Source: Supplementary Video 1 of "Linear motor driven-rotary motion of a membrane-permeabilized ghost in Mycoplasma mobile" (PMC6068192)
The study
Mycoplasma mobile is a flask-shaped bacterium that glides on solid surfaces using leg-like surface proteins. The authors permeabilize the cell membrane with detergent to make "ghosts", supply ATP from outside, and study how the motility machinery works by following the ghosts under the microscope.

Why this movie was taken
It is the basic example of the ghost preparation used in the study, made with 0.013% Triton X-100, a higher dose than the 0.009% used in earlier work, and filmed at saturating ATP (exact concentration not given for this movie). It is a single-panel phase-contrast view of a glass surface, with no fluorescent marker; ghosts are the small dark bodies, some round and some elongated. Frames are 33 ms apart. The printed clock, bottom left, appears to be in seconds and runs from 0.000 to 11.814. Scale bar (top right) 10 µm.

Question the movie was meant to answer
What movement, if any, do individual ghosts make on the glass when ATP is plentiful, and do all ghosts in the field behave alike?

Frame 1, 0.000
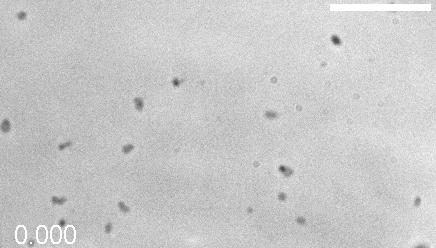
Each dark body is a *Mycoplasma mobile* cell reduced to a ghost: Triton X-100 has opened its membrane, so small molecules can exchange with the buffer while the gliding machinery stays in place. In intact cells, other work shows that hundreds of leg proteins (Gli349) around the neck of the flask catch sialylated sugars on the glass, pull and release. Gli521 is thought to pass on force from internal motors related to the F-type ATPase, driving smooth gliding at a few micrometres per second, neck first. In a ghost, the experimenter supplies the fuel. Any ATP-driven movement must therefore come from the surviving machinery, without the cell's metabolism or an intact membrane to hold an ion gradient.

The higher detergent dose tests how well that machinery still works as a unit. The ghosts here are scattered, mostly 1–1.5 µm long, and already differ: some are rounded, some elongated or two-lobed, as if a neck or tail persists. Most are pale grey, consistent with lost cytoplasm, while a few are denser and have perhaps kept more of their contents. They lie in focus near the glass, probably held by their legs, but one frame cannot show whether any is moving, or whether it glides, turns or merely jiggles.

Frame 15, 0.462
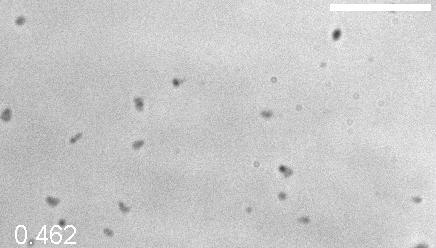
Ghosts have begun to separate into distinct behaviours, and at least some have working gliding machinery. Toward the left side of the field, three travel steadily about 1.1–1.3 µm in 0.46 s, roughly 2.3–2.9 µm/s, close to intact-cell speed. The slender one keeps its thinner end leading and its denser lobe behind, probably a surviving neck pulling the body. Travelling ghosts head different ways while several others, including the dense one with a pale lobe, stay put, so neither flow nor stage drift explains the movement. A bent, two-lobed ghost stays almost still for about 0.3 s, then moves off as its outline becomes more compact, perhaps because a holding leg releases.

Other ghosts turn instead of travelling. The elongated one at the far right goes round clockwise about 1.2 times on a circle of roughly 0.2 µm radius, its axis and centre turning together. More than a full turn in one sense favours legs pulling around an off-centre hold over Brownian swinging. The upper-left ghost moves clockwise along about 0.4 of a circle and the small one just right of the clock about a third, too little yet to call sustained rotation.

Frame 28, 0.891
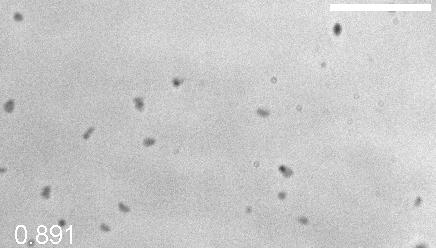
The machinery of the fast ghosts keeps pulling steadily: the slender one covers another 1.3 µm (about 3 µm/s), neck-like end still leading. Its long axis wobbles relative to its path, so its legs probably grip loosely enough for the body to swing. The large ghost at the left edge and the rounder one ahead of the slender ghost also keep their headings, at about 2.2–2.6 µm/s.

A two-lobed ghost at lower left glides at similar speed along a curve, its body axis turning with its heading through most of a right angle. Unequal pull or drag across its leg array would produce this.

A slower class is now clear: the dense ghost near the scale bar and an elongated one near mid-field creep only 0.4–0.5 µm, perhaps with fewer working legs or more that hold on. Others remain fixed despite the same ATP, so attachment alone does not ensure motion. The far-right ghost turns on clockwise through another three-quarters of a circle without reversing. The one beside the clock adds a little under half a turn and the upper-left one about a quarter, both clockwise, so turning on the spot is probably a third use of the same pulling legs.

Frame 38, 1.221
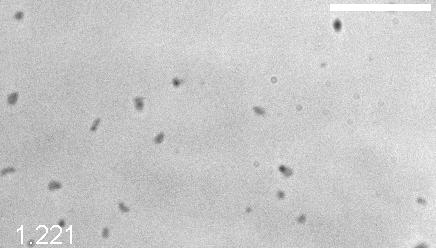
Turning on the spot is now clear in a second ghost. The small ghost just right of the clock goes clockwise round about two-thirds of a circle of nearly 0.3 µm radius while its long axis turns with it. Legs pulling on one side of a holding point would do this, turning linear pulling into rotation. The far-right ghost adds about three-quarters of a clockwise turn, while the upper-left one barely moves, so a turner can pause.

An elongated ghost low in the right half of the field behaves differently. It swings anticlockwise by about 70° and then keeps the new tilt, a change of orientation that a loose tether or a switch between holds could give without sustained rotation.

The gliders keep their pace, the slender one and the rounder one ahead at about 3.3 µm/s and the large one near 2.6. The lower-left glider's axis swings clockwise faster than its heading, so body and pulling direction are only loosely coupled. Another slender ghost glides in from the left edge, while the dense ghost near the scale bar creeps at about 1.3 µm/s and others remain fixed.

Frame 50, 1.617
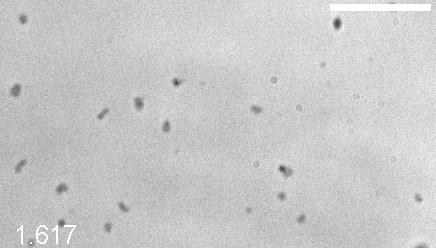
Turning on the spot now looks like sustained motor-driven rotation. The ghost just right of the clock swings its axis through another half-turn clockwise, so with the last interval it has made about 1.2 revolutions in 0.7 s. The far-right ghost turns about 0.6 of a revolution clockwise as its centre loops round. The upper-left ghost, after pausing, moves clockwise round about half of its small circle. Tethered Brownian motion should reverse often; none of the three does, so pulling legs probably swing each body around a holding point. The shared direction may reflect a handed leg array, but three ghosts are few.

The lower-left glider lies between the classes: it slows to about 1.9 µm/s net and bends from crossing the field to heading down it, while its body turns clockwise well past a right angle. The newly arrived slender ghost (about 3.5 µm/s) curves the opposite way, so gliding has no fixed handedness here.

The straighter gliders hold 2–3.6 µm/s. The dense creeper drops to about 0.4 µm/s and several ghosts stay fixed, so with ATP shared, the differences probably lie in each ghost's surviving legs and attachments.

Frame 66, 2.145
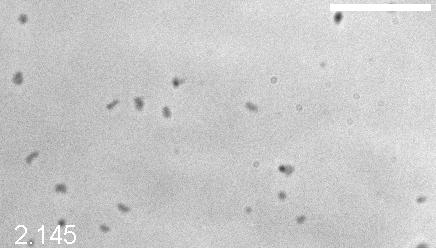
Rotation in the two steadier turning ghosts is now better explained by sustained motor work than by tethered diffusion. The far-right ghost completes a full clockwise loop and starts another (roughly 2.4 turns/s), while the one beside the clock sweeps about three-quarters of its circle in the same sense. Neither visibly reverses, so their legs probably keep pulling around an off-centre hold. The upper-left ghost instead stays put throughout at one point of its circle, so a turner can be held while ATP is plentiful.

The gliding ghosts also sustain work: the two slender ones, the rounder one and the large one cover 1.2–1.4 µm (2.3–2.7 µm/s). The rounder one is curving anticlockwise, from crossing the field to climbing it. The leading slender ghost's axis swings first one way, then the other, so its attachment remains loose.

The lower-left glider has all but stopped despite unchanged ATP, probably because some legs are holding on. The dense ghost near the scale bar instead recovers to about 1.1 µm/s, so pace varies within one ghost too. In the fixed two-lobed ghost, the pale lobe swings anticlockwise around the dense one by about 20°; motor pull or passive slack could explain this.

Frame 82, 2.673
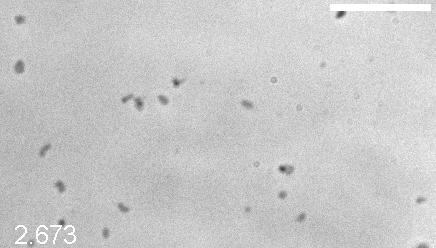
Gliding and turning now look like two outcomes of the same pulling legs. The lower-left ghost, which glided and then stalled, stays within about 0.2 µm while its body swings clockwise from crosswise to steep, perhaps 50–60°. Its motors have probably not failed; some legs hold while others pull around them.

The established rotators keep their sense. The far-right ghost completes another clockwise loop (about 2 turns/s) and the one beside the clock manages about two-thirds of a turn, so turning rate probably depends on each ghost's leg arrangement. The upper-left ghost stays fixed for about 0.4 s, then shifts 0.3 µm within 0.1 s, clockwise along its earlier circle, perhaps as a holding leg lets go.

Both slender ghosts glide on at about 3 µm/s and the large one at 2.2. The rounder glider keeps curving anticlockwise at about 2.5 µm/s, now bending back toward the leading slender ghost. That slender ghost has just reached a stationary neighbour, without visibly moving it. The dense ghost by the scale bar still creeps, at roughly 0.9 µm/s.

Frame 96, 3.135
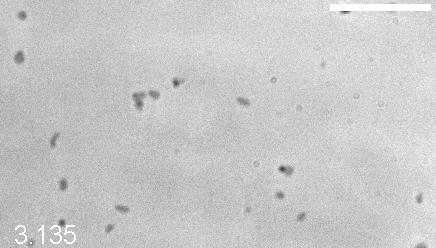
Gliding machinery in one ghost can pull past a fixed neighbour without dislodging it. The leading slender ghost slides across the upper end of the stationary one at roughly 2.6 µm/s with no clear pause, its axis levelling as it goes. The two bodies overlap in projection, so I cannot tell whether they brush past or one rides partly over the other. The neighbour is probably held firmly by its own legs. The rounder glider, which earlier led the slender one in the same direction, has curved anticlockwise until it now comes back head-on at about 2.3 µm/s, so a steady pull can be steered almost right round.

The second slender ghost keeps about 3 µm/s and the large one about 2. Both established rotators continue clockwise: the one beside the clock by just over half a turn, the far-right one by roughly three-quarters. The upper-left ghost also takes up turning again, moving clockwise round about half its circle. The stalled lower-left ghost turns only another 30° or so clockwise, while an elongated ghost to its right tilts about 20° anticlockwise in place, too little to call sustained rotation.

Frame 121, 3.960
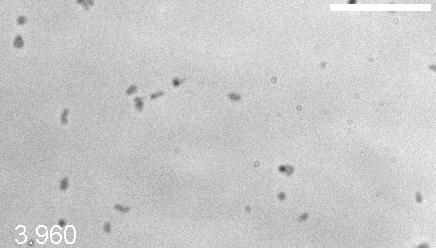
Each ghost's machinery keeps its own heading even in close contact with another. The oncoming rounder ghost and the leading slender one merge in outline for about 0.2–0.3 s, then separate on opposite sides of each other. The slender body emerges thin end first, so passing explains this better than rebounding. It averages about 2.2 µm/s, probably slower during contact and faster after; the oncoming ghost sustains about 2.8 µm/s, then bends away past the stationary neighbour. That neighbour stays put, so its legs evidently hold against any push. Rubbing bodies or briefly hindered legs could explain the slowing.

The second slender ghost (about 3 µm/s) and the large one (1.9) glide on untouched. The upper-left ghost has changed from halting shifts to continuous rotation, going clockwise round its 0.25 µm circle about 1.3 times (1.6 turns/s), so its earlier stops left the machinery intact. The other rotators also remain clockwise: the far-right one completes about one loop, slower than its earlier 2 turns/s, while the one beside the clock makes three-quarters or slightly more. Their sense is steadier than their rate, as expected if the number of engaged legs varies. The lower-left ghost barely turns now, so its pivoting has largely stalled.

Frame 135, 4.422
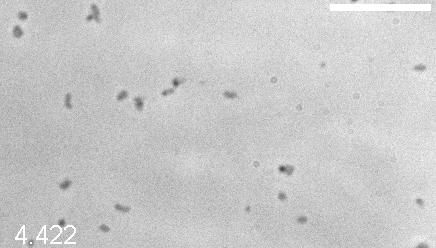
The rotators' legs appear to work in bouts. The far-right ghost stays nearly upright for about 0.2 s, then swings clockwise through roughly a third of a turn in the next 0.2 s. With ATP unchanged, a holding leg that binds briefly and then lets go would explain this better than a fuel shortage. The ghost beside the clock keeps turning, about three-quarters of a clockwise circle, and the upper-left one covers about 0.7 of its own as the large glider closes on it. The lower-left ghost, whose pivoting I had called largely stalled, turns another 40° or so clockwise, so its motors are still pulling at least intermittently.

Gliding persists: the second slender ghost makes about 3.4 µm/s, the large one 2.2, and the oncoming ghost 2.4 as it moves clear. The leading slender ghost (2.4) now meets the dense fixed ghost, which does not budge. Two newcomers glide in, one from the right edge at nearly 3 µm/s and a three-lobed body from the top, probably two ghosts in contact or overlapping, which still make net travel.

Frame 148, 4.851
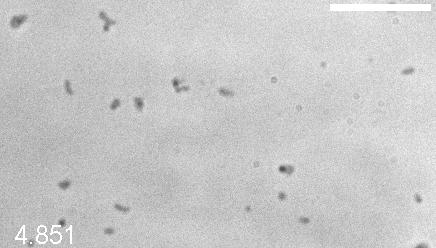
Two ghosts in contact can keep travelling while their outline turns. The three-lobed body moves about 1.4 µm (roughly 3.3 µm/s) while its lobes swing anticlockwise by perhaps 40°. A linked pair with unbalanced pulls would do this, but so would one ghost sliding across the other, each on its own heading; this interval does not separate them.

The leading slender ghost slips around the dense fixed ghost and comes out beyond it, averaging about 3.4 µm/s. The dense ghost barely moves, again suggesting firm leg attachment. The large ghost (about 2 µm/s) runs into the circling upper-left ghost and their outlines merge; whether they stick is not yet clear.

The far-right rotator again lingers nearly upright, for about 0.13 s, then swings clockwise by more than a third of a turn. This strengthens the case for brief holding between pulls. The one beside the clock slows to a little under half a turn, still clockwise. The second slender ghost (3 µm/s), the oncoming one (2.6) and the right-edge newcomer (2.8) keep gliding.

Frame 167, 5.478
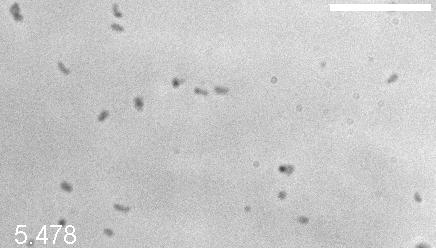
Ghosts can meet, cross and separate while each keeps its own pull. The three-lobed body turns anticlockwise, opens into an L, then splits into two elongated ghosts, with the gap clear only in the last 0.1 s as they move apart. One had shifted from one side of the other to its opposite side before leaving, so crossing in contact fits better than a firm joint.

The large ghost and its upper-left neighbour still share an outline, whose long axis swings clockwise by nearly a right angle. The larger body comes to lie ahead of the smaller, so it is probably sliding around its neighbour, though the two may also turn as a pair.

The ghost beside the clock recovers from its slow bout to complete about one clockwise circle, supporting a variable number of engaged legs. The far-right ghost also makes about one full clockwise loop and the lower-left one about 55°.

Gliders keep pace: both slender ghosts make about 3 µm/s, the oncoming one and the right-edge newcomer about 2.6–2.7. The leading slender ghost now closes on an elongated one creeping toward it.

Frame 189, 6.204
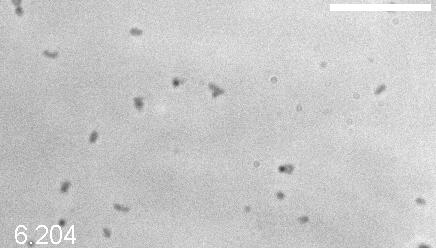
One ghost's machinery can carry it past a neighbour it is touching. The large ghost keeps moving toward the field edge while still in contact with the upper-left one, which stays within about 0.5 µm of its circle. The large body is leaving the field, so the combined outline cannot show whether it drags its partner; it has slowed from its earlier 2 µm/s, as contact drag would predict. The halves of the former three-lobed body keep diverging, one leaving the field and the other gliding at about 2.7 µm/s, so each has its own working machinery.

The leading slender ghost meets the creeping elongated one, which tilts as their outlines overlap. Its dense lobe still advances at about 2.5 µm/s, so the contact hinders it little so far. The right-edge newcomer slows without touching any other ghost, from nearly 3 to about 1.5 µm/s, probably because some of its legs begin to hold.

All three visible pivoting ghosts stay clockwise. The far-right and clock-side ghosts finish about 1.3 and 1.1 circles, and the lower-left one turns 80–90°, faster than before. The oncoming ghost (about 3.2 µm/s) and second slender one (2.6) glide on, the latter's bent body swinging anticlockwise.

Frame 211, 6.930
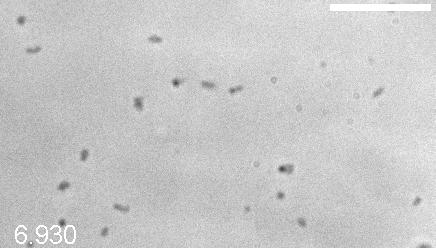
A turning ghost can keep its hold on the glass through a collision. The large ghost leaves the field, and the upper-left one stays almost still for about 0.3 s, then moves off clockwise along nearly half of its old circle, with the same centre to within about 0.1 µm. Its holding point probably survived the contact. The leading slender ghost likewise clears its creeping neighbour. It emerges thin end first at about 2.4 µm/s, while the neighbour creeps on the other way, so both machineries still work.

The right-edge newcomer has changed mode: after several micrometres of gliding it drops to about 0.3 µm/s with no ghost near it. Strong holding by its legs or loss of pull could stop it; ATP shortage is unlikely while others move.

The far-right rotator swings clockwise by about 100° in 0.2 s, then holds one tilt for roughly 0.5 s, its longest pause yet. The ghost beside the clock meanwhile finishes slightly more than a circle, so the pause is probably a local leg hold. The lower-left ghost turns only about 30° clockwise. Low in the right half of the field, the elongated ghost that earlier swung anticlockwise swings about 40° clockwise, so unlike the rotators it reverses.

The oncoming ghost and the remaining half of the former three-lobed body keep about 2.8 µm/s, and the bent slender one 2.5.

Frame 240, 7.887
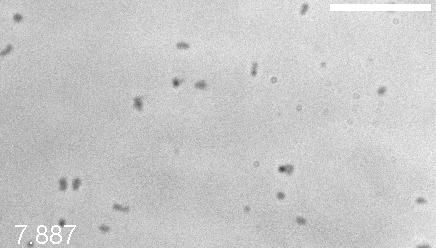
The upper-left ghost is circling continuously again. It goes clockwise about 1.3 times round its old circle (roughly 0.3 µm radius) in just under a second, close to its pace before the large ghost ran into it. Its motor and off-centre hold therefore outlasted the collision.

The lower-left ghost, sluggish before, turns about 120° clockwise. The one beside the clock completes slightly more than a circle. The one nearest the right edge stays tilted for about 0.2 s, then makes about one and a half turns, so its long hold left the motors working. All four sustained turners go clockwise here, which would fit a handed leg array, though that is still a guess.

Gliding is just as steady. The leading slender ghost curves the other way, anticlockwise, from crossing the field to climbing it at about 3 µm/s, so its steering differs from the rotators' sense. The former oncoming ghost, still at about 3 µm/s, comes down the field beside the lower-left ghost, within about one body width, and neither visibly disturbs the other yet. The stalled right-edge newcomer stays near one place while its outline becomes shorter and rounder, perhaps as the body tilts or draws in around its hold. The dense ghosts remain fixed.

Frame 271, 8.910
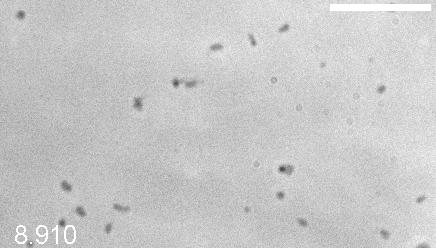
The turning ghosts run without long holds in this interval. The far-right ghost makes about two clockwise loops in a second, slightly below its fastest early rate, so its earlier pauses left the motor undamaged. The upper-left ghost completes about 1.3 clockwise circles. The one beside the clock makes slightly more than one turn, and the lower-left one about 130°, all clockwise.

The former oncoming glider passes the lower-left ghost at roughly 2.7 µm/s, bending anticlockwise, and leaves its turning uninterrupted. Passing contact, if any, thus need not jam either machinery. The leading slender ghost climbs on thin end first (2.9 µm/s), and a newcomer enters from the bottom at a similar pace. The stalled right-edge newcomer remains stationary, so its stop is no brief pause.

The creeping ghost advances about 1 µm to the dense fixed one, passing over a small speck that has been fixed to the glass throughout and neither snags it nor moves. It therefore keeps its slow pull right up to contact.

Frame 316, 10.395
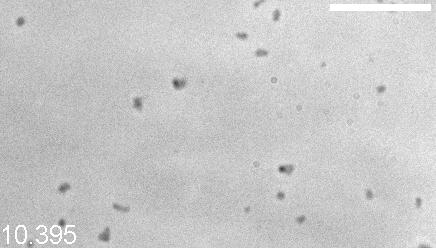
Rotation, like gliding, can be halted by a hold. The upper-left ghost completes almost half a circle more and then stays put for over a second. The far-right ghost makes about 1.3 clockwise loops, lingering nearly upright for about 0.5 s near the end, and the lower-left one turns about 100° clockwise, more and more slowly.

Contact can slow a glider without stopping it. The glider that passed the lower-left ghost reaches the rotator beside the clock at about 2.5 µm/s. With the outlines merged, its dense body still advances, but for the last half second at only about 1.5 µm/s. Until then the rotator was turning clockwise as before; its free end then points one way, as if contact pins it. Drag between the bodies or opposed pulls would explain both.

The creeping ghost draws onto the dense fixed ghost at about 0.6 µm/s, leaving the fixed speck behind. The stalled right-edge newcomer still does not move. The ghost low in the right half of the field swings about 60° anticlockwise, reversing again.

Elsewhere two gliders pass in opposite directions at about 3 µm/s. The leading slender ghost now curves clockwise, reversing its earlier bend, so its curvature is not a fixed property of its leg array.

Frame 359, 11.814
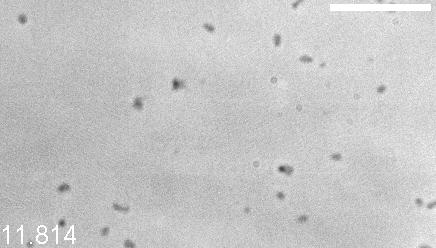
The contact beside the clock was a temporary hindrance, and both machineries survive it. The merged pair opens into two bodies within about 0.3 s. The glider moves off toward the lower field edge, first at roughly 2 µm/s and then more slowly. Its partner goes back to turning clockwise, almost two circles in just over a second on the same site and with the same radius of about 0.25 µm, so its off-centre hold also lasted. The upper-left ghost escapes its own hold. After staying put until about 11.1 s, it moves clockwise round about 0.8 of its circle, as if its legs had kept working capacity throughout. The far-right ghost makes close to one clockwise turn, interrupted by holds of up to about 0.4 s, while a newcomer approaches from the field edge. The lower-left ghost, by contrast, turns less than 20° in 1.4 s, so its pivoting has stalled.

Gliders sustain 2–3.6 µm/s, one bending anticlockwise by about 45°, while another travels steadily at only 1.7. Several ghosts remain fixed, including the right-edge newcomer that glided in and stopped. Over the whole movie, plentiful ATP thus supports gliding, turning and intermittent holding. The mixture probably reflects which legs survive and grip in each ghost rather than fuel supply.

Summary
Detergent-opened *M. mobile* ghosts run on ATP supplied from outside. Other work says leg proteins catch sugars on the glass, pull and release, so net pull gives travel and pull around an off-centre hold probably gives turning. From the first second, several ghosts glided at about 2–3.5 µm/s, near intact-cell speed, while others crept at around 1 µm/s or stayed fixed. Turning was also there from the start: three ghosts circled clockwise within about 0.2–0.3 µm. The far-right one made about 16 turns and the one beside the clock at least 15, both averaging about 1.4 turns/s and peaking above 2. The upper-left one turned haltingly, then continuously from about 3 s, was met by the large glider at 4.6–6.4 s, resumed the same circle, and paused at about 9.2–11.1 s. The lower-left ghost glided, stalled near 2 s, then pivoted clockwise about two turns until about 10.3 s. A glider from the right edge slowed and stopped at about 6.4 s for good. Gliders that met neighbours passed or separated, sometimes slowed. Gliding and turning continued to 11.8 s, so the machinery survived the higher detergent dose. Differences between ghosts probably reflect which legs survive and grip.

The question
The ghosts do not behave alike. Some glide along straight or curved paths, some rotate in place throughout (0–11.8 s, with pauses), some creep, some stay fixed, such as the dense two-lobed one, and one low in the right half of the field swings back and forth without net rotation. Individuals also change mode. The movie answers clearly what movements occur and that they differ. It only partly explains them: it has no ATP-free or low-ATP comparison, no view of legs, and no independent check that every fast glider is fully permeabilized. Motor-driven rotation is well supported by many turns in one sense. Companion movies of the study agree: a rotator stops after free sialyllactose is added and another stops in the presence of an antibody to Gli521. How legs produce rotation is inferred. A few ghosts in one field cannot give population proportions.

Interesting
1. All four sustained turners go clockwise as displayed, although gliders curve both ways. A handed leg array could do this, but in the antibody companion movie at least one ghost circles anticlockwise through about five turns before stopping. The sense may therefore depend on where the hold lies, unless that view is mirrored; handedness is only tentative. Many rotators should be scored with image orientation checked.

2. Turning pauses and resumes in the same sense while other ghosts keep moving, as in the far-right ghost (6.4–7.1 s) and the upper-left one (1.6–2.6 and 9.2–11.1 s). The upper-left and clock-side ghosts also resume on nearly the same circle after a collision, so their hold on the glass survives it. A leg that binds and releases could cause the pauses and a firmer attachment could set the pivot; confidence is moderate. Faster imaging across ATP and free sialylated-sugar concentrations would show what sets pause length.

3. One elongated ghost crept about 7 µm in 6.9 s, averaging nearly the same 1 µm/s over each long stretch, about a third of the fast gliders' pace. Fewer pulling legs or more drag could explain this. The speed is fairly sure, the cause is not. Stall force from optical tweezers, compared with labelled leg counts, would separate them.

